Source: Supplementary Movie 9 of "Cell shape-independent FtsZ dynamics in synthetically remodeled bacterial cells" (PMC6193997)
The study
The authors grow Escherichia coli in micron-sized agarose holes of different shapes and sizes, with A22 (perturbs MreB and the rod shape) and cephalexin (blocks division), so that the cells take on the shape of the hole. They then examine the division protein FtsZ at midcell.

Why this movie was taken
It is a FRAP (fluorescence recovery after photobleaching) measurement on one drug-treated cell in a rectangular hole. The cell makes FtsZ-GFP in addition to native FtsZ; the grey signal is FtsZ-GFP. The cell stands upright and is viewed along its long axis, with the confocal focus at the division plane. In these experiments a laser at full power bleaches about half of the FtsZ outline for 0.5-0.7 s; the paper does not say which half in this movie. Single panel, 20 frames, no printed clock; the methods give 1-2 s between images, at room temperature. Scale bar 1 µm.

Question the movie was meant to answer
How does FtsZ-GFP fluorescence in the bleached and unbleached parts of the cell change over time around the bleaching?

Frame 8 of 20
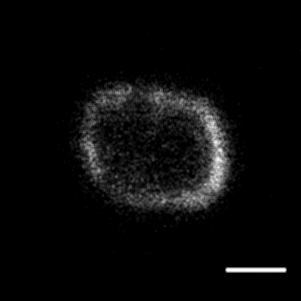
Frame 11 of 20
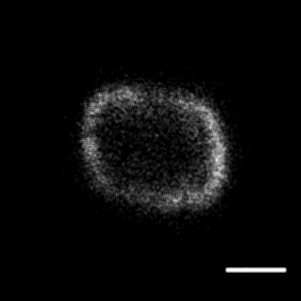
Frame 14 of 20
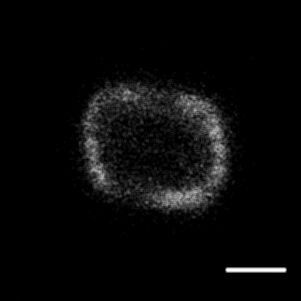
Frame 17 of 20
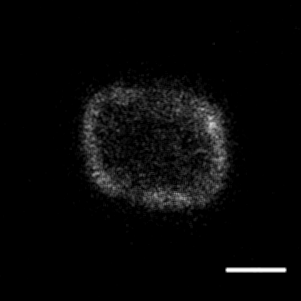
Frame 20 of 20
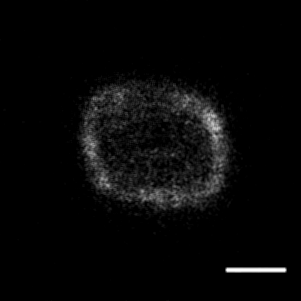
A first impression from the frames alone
Two FtsZ fronts appear to converge from opposite directions and close a gap. In the frames, the dense stretch on the lower long wall strengthens around frames 12-14. Its peak then drifts toward the refilled half and it loses its separate identity by frame 18. Over the same span the end of the short-wall band extends around the lower corner of the refilled half (frames 13-17). The dim stretch between them is largely filled by frame 18. Earlier notes measured the two shifts separately, each at roughly 20-60 nm/s, which overlaps published treadmilling speeds. Together they suggest opposite directions of travel within one ring, meeting and merging. Treadmilling and merging are inference; uneven recovery and noise could mimic convergent motion.

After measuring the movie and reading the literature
Ring gap refills; converging fronts not proven
In one bacterium whose FtsZ outline was half bleached, a dim gap near one corner narrowed from both sides and filled back to about the dip it had before bleaching, and this single event cannot be told apart with confidence from uneven recovery in place.

FtsZ forms a belt of short treadmilling clusters around the division plane. Here the left half of the belt in one rectangular cell is bleached and recovers. The first reader saw a dim stretch on the lower wall close from both sides and suggested two fronts travelling toward each other and merging. This is one event in one cell; the repeats that would decide it (other FRAP cells, time-stamped unbleached cells, a slow-GTPase mutant) are not available, so the cause is untested.

I unwrapped the outline into a kymograph normalised to ring signal. The picture is partly right. A dense stretch beside the bleach border strengthens at frames 12-14 and loses its separate peak by frame 18, while the short-wall band reaches round the lower-left corner. The dim stretch rises from about 0.56 to 0.91 of the ring mean, its borders moving inward at +50±18 and -87±16 nm per frame. Drift is one pixel.

Merging is not seen. A dip was there before bleaching (minimum 0.69) and is there at frames 18-20 (0.69-0.75), deeper again at frame 20 than at 18-19, with lobes on either side.

Travel is not established. If each position merely recovers in place at its own rate, the same borders slide inward at +28±21 and -57±22 nm per frame, and neither observed border differs singly. Fixed lobes that brighten and fade fit both sides within noise, though a moving corner lobe fits somewhat better. Cross-correlation shows nothing beyond this model, but it is a weak test.

Three results go against plain in-place recovery: the dense stretch's centroid moves 42 against 19±9 nm per frame (p 0.0025), both borders together are this extreme in 1% of simulations, and the gap fills more than simulated (p 0.045). The dense stretch also rises and then falls. Some cluster dynamics are therefore likely; whether clusters travel or brighten and fade in turn is unresolved. The interval of 1-2 s leaves speeds uncertain twofold.

In 4 of 4 traced unbleached square cells local motion runs both ways, with convergent pairs no commoner than divergent ones. Opposed motion is thus plausible and ordinary in this preparation.

The paper shows apparently this cell in Fig. 4e and reports half-region recovery and, separately, treadmilling; I found no mention of convergence. Collision of treadmilling FtsZ filaments is published for B. subtilis and bidirectional movement for S. pneumoniae, so even the first reader's version would be another example.

Conclusion: real two-sided refilling, most likely uneven recovery with cluster turnover (about 68%); opposed travelling clusters about 20%.

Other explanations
1. Two opposed treadmilling clusters approach each other; about 20%. For: centroid beyond the null (p 0.0025); joint border test 1%; gap depth p 0.045; a corner lobe drifting about 27-40 nm per frame; both directions of motion in 4 of 4 unbleached square cells. Against: fixed lobes that brighten and fade fit within noise; at about 1.2 s per frame border speeds would be about 40 and 70 nm/s, the second above the paper's 25±11 nm/s (near 2 s they would be 25 and 43); lobes near bins 60 and 95 are still separate at frame 20.
2. Only the dense stretch moves, the other side refills in place; about 10%. For: the centroid is the clearest travel measure outside the null. Against: two fixed lobes suffice.
3. Rotation, drift or focus; about 2%. Against: drift 17 nm; the two borders move oppositely; fixed cells in Supplementary Fig. 10 do not rotate.
4. Noise: cannot explain the filling (0.56 to 0.91), but single-frame peak positions are within it. Uniform-rate recovery gives two-sided narrowing in 16% of runs, but is rejected for centroid (0 of 400), peak (p 0.025) and gap depth (p 0.0025).

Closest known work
Nearest: PMC8079713 (passages opened): vertically held B. subtilis, 1 frame/s kymographs; treadmilling FtsZ filaments in nascent rings frequently collide, often with aggregation and temporary arrest. Same kind of event, resolved directly; differs in species, native shape, sparse rings, no bleaching. What would be left as new: only the setting, a moulded E. coli cell recovering from half bleaching, and that is not shown here.
PMC6193997 (source, passages opened): recovery and treadmilling reported separately; no convergence.
PMC6386697 (passages opened): vertical S. pneumoniae, FtsZ moves both ways round one ring at 30.5±9.3 nm/s; its introduction attributes bidirectional treadmilling to the E. coli and B. subtilis studies too.
PMC11473364 (passages opened): model and in vitro AFM; a filament that meets another stops growing and shrinks, so meeting need not mean merging.
PMC5979038, PMC6917738: abstracts only.

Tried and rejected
Crossfade between frames 11-12 and 18-19: residuals 0.15-0.22 against unsmoothed noise about 0.16; does not decide. Cross-correlation on the dense side is unstable (219 and 109 nm per frame at lags 1 and 2, at the search limit) and was not used as a speed; a control stretch at the upper gap also gave -45 and -31 nm per frame (null p 0.13), so such shifts are not special to the lower wall. Frame interval from half-time failed: 5.1 frames by bleached/unbleached ratio, 3.2 by ring fraction. First traces of Movies 5-7 ran inside the ring and were redone.

